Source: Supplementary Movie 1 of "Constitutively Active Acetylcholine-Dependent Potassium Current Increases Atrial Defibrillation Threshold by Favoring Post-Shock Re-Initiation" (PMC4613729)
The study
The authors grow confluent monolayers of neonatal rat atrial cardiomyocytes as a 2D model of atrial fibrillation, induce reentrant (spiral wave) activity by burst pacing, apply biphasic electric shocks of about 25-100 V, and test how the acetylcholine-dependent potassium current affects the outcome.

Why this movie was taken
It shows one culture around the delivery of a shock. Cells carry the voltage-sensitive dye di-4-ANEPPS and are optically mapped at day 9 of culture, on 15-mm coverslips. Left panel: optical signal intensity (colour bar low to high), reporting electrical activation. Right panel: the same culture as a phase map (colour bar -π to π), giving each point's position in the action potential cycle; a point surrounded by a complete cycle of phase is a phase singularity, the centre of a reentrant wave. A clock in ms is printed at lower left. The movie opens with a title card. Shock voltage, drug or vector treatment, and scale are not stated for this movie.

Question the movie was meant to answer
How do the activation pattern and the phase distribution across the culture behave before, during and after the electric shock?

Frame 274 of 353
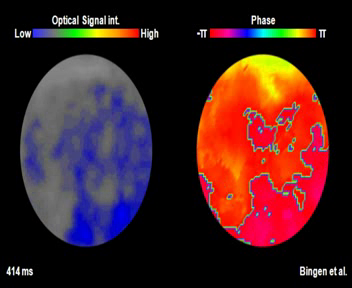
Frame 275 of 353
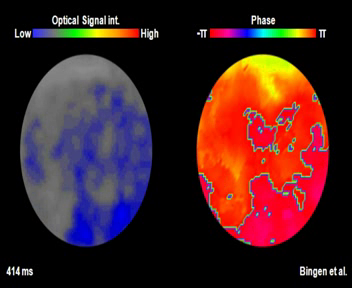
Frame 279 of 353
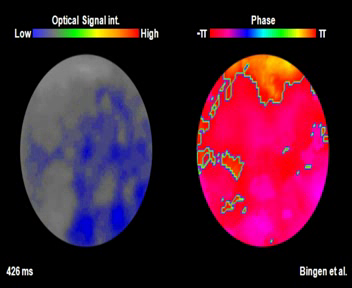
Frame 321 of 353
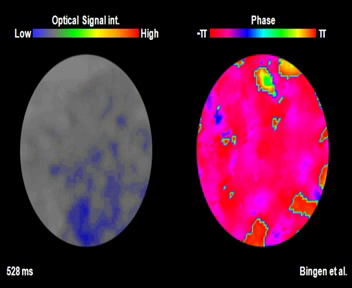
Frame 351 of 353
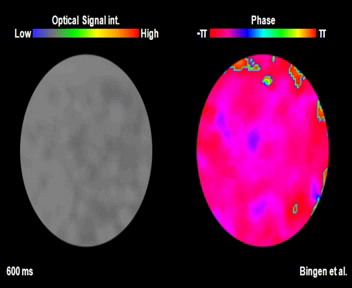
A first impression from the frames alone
Isolated phase islands after the shock keep reappearing at the former singularity. Seen: in the quiet sheet at 504, 528, 552, 576 and 600 ms, a small mid-cycle phase island lies, by eye, within about 1 mm of where the singularity sat from 6 to 330 ms (if the map spans 15 mm). No depolarisation accompanies it. The notes called this island noise but did not say that it overlies the old core. Known: phase becomes unreliable where signal amplitude is small. Inference: this spot may be a fixed patch of weak signal, such as a gap, poorly coupled cells or non-myocytes, that could also have anchored the rotor. Other scattered islands occur, mainly at borders, so chance or an edge effect is possible.

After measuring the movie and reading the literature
Old rotor core flickers in the phase map
In one culture, after a shock stopped the rotating wave, the computed phase map kept flickering where the wave had pivoted; the cells there responded to the shock nearly as strongly as elsewhere, so a leftover of the phase calculation is the likeliest cause, but this is not proven.

A monolayer carrying a single rotor is shocked at about 336-348 ms and falls silent. The first reader noticed patches of odd phase returning where the rotor had pivoted, and suggested a fixed patch of weak signal that may have anchored it.

The co-location is real in this one culture. An island lies within 1 mm of the old mean singularity in 19 of 21 samples from 480 to 600 ms, against 9% at 126 matched control spots. The deviant area fraction is 0.231, against a control maximum of 0.021. It does not repeat: Movie 2 has no silent period, and the one early island in Movie 3 is 2.2 mm from the old core.

The cause is not settled. The authors' phase algorithm could not be rerun because it is not in the text available. Of eight kinds of phase calculation tried, only one gave the excess, and a homogeneous simulated rotor did not reliably leave a ghost, whereas a simulated weak patch often gave islands.

Still, a weak patch is poorly supported. A gap or a cluster of non-myocytes should respond weakly to the shock. The hotspot swings little during reentry (0.11 against 0.36), as expected at a pivot, but its shock peak is near normal (0.78 against 0.86) and its shock signal over noise is ordinary (47 against 50). Above rest, the amplitude is modestly lower (0.56 against 0.65), and spatial filtering could hide a small gap. The authors state that the functional core did not affect shock-induced depolarisation.

With the one method that worked, hotspot history joined to noise from elsewhere stays deviant (0.66), while ordinary history joined to hotspot noise does not (0.12). The phase there thus depends on what the pixel did earlier. That fits a leftover of the calculation, but a pixel's history would carry a defect too, and swaps under other methods were inconsistent. I put the ghost at about 60% and a tissue difference, gross or subtle, at about 30%. Residual micro-reentry is unlikely, though power was checked at 15.9 Hz only.

The text read and Figs 1-7 do not report this; Fig. 2 uses the same culture but stops before the islands. The supplement was unavailable. The nearest paper opened, PMC8494009, describes ill-defined phase at linear cores during activity. The practical lesson is small: mask phase maps of silent tissue by amplitude before counting singularities. Repeated re-induction, with staining of the spot, would decide between ghost and tissue.

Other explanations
(a) Fixed patch of weak signal (gap, non-myocytes) that anchored the rotor, about 15%. For: co-location; in simulation a patch at 25% signal usually gave more islands than the rest. Against: shock response and signal-to-noise near normal, though blur weakens this; the PS track moves.
(b) Subtle heterogeneity with normal dye signal, about 15%. For: the rotor stays in place, and the area beside the lower lobe is the latest bright spot after the shock (354-360 ms). Against: late activation is also expected at a former core. Untested.
(c) Residual micro-reentry or subthreshold oscillation, about 4%. Against: the lobes do not cycle alike (0.47 and 2.98 net cycles in 120 ms) and optical power at 15.9 Hz is ordinary (0.025 against 0.024 and 0.026). Limit: that is a single frequency bin; lobe B cycles at about 25 Hz, where power was not measured.
(d) Chance or edge effect, about 3%. Against: 0.231 against a matched maximum of 0.021.
(e) Compression or repeated frames, about 3%. Against: only distinct samples were counted and the islands also show plainly by eye.

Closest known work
Nearest opened: PMC8494009 (passages). Same: phase is ill-defined at linear rotor cores and conduction block lines, and gives false PSs. Differs: during activity, not in a silent sheet. What is left as new is only the persistence of disordered phase at the old core after termination, in one culture.
PMC4613729 (source, opened): says the core did not affect shock-induced depolarisation; no mention of the islands in the text read.
PMC8718715 (passages): phase maps and PSs are prone to artefacts in noisy or sparse data.
PMC6004038 (passages): in HL1-6 cells, restarted re-entries never returned to the same place; another cell line, mainly calcium signal.
PMC6195347 (passages): spiral cores in rat atrial monolayers dragged by light; nothing on residual phase found.
Not opened, abstracts or openings only: PMC13705599, PMC9275727, PMC7386053.

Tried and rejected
Seven Hilbert and delay pipelines did not reproduce the islands, and their mirrored-noise swaps were inconsistent. Simulated homogeneous rotor with a uniform shock: no islands at all with mean-subtracted phase except at the highest noise, where core and rest were about equal; with high-pass filters the core exceeded the rest in some settings (for example 0.166 against 0.088) and fell below it in others; the weak-signal patch often exceeded both. With extrema-based phase the simulated core was never above the rest (for example 0.362 against 0.386), while the patch was above it in some settings. These results favour the rival over the ghost and lowered its probability. Residual activity was sought at 15.9 Hz only. Amplitudes come from a nonlinear, compressed colour map.

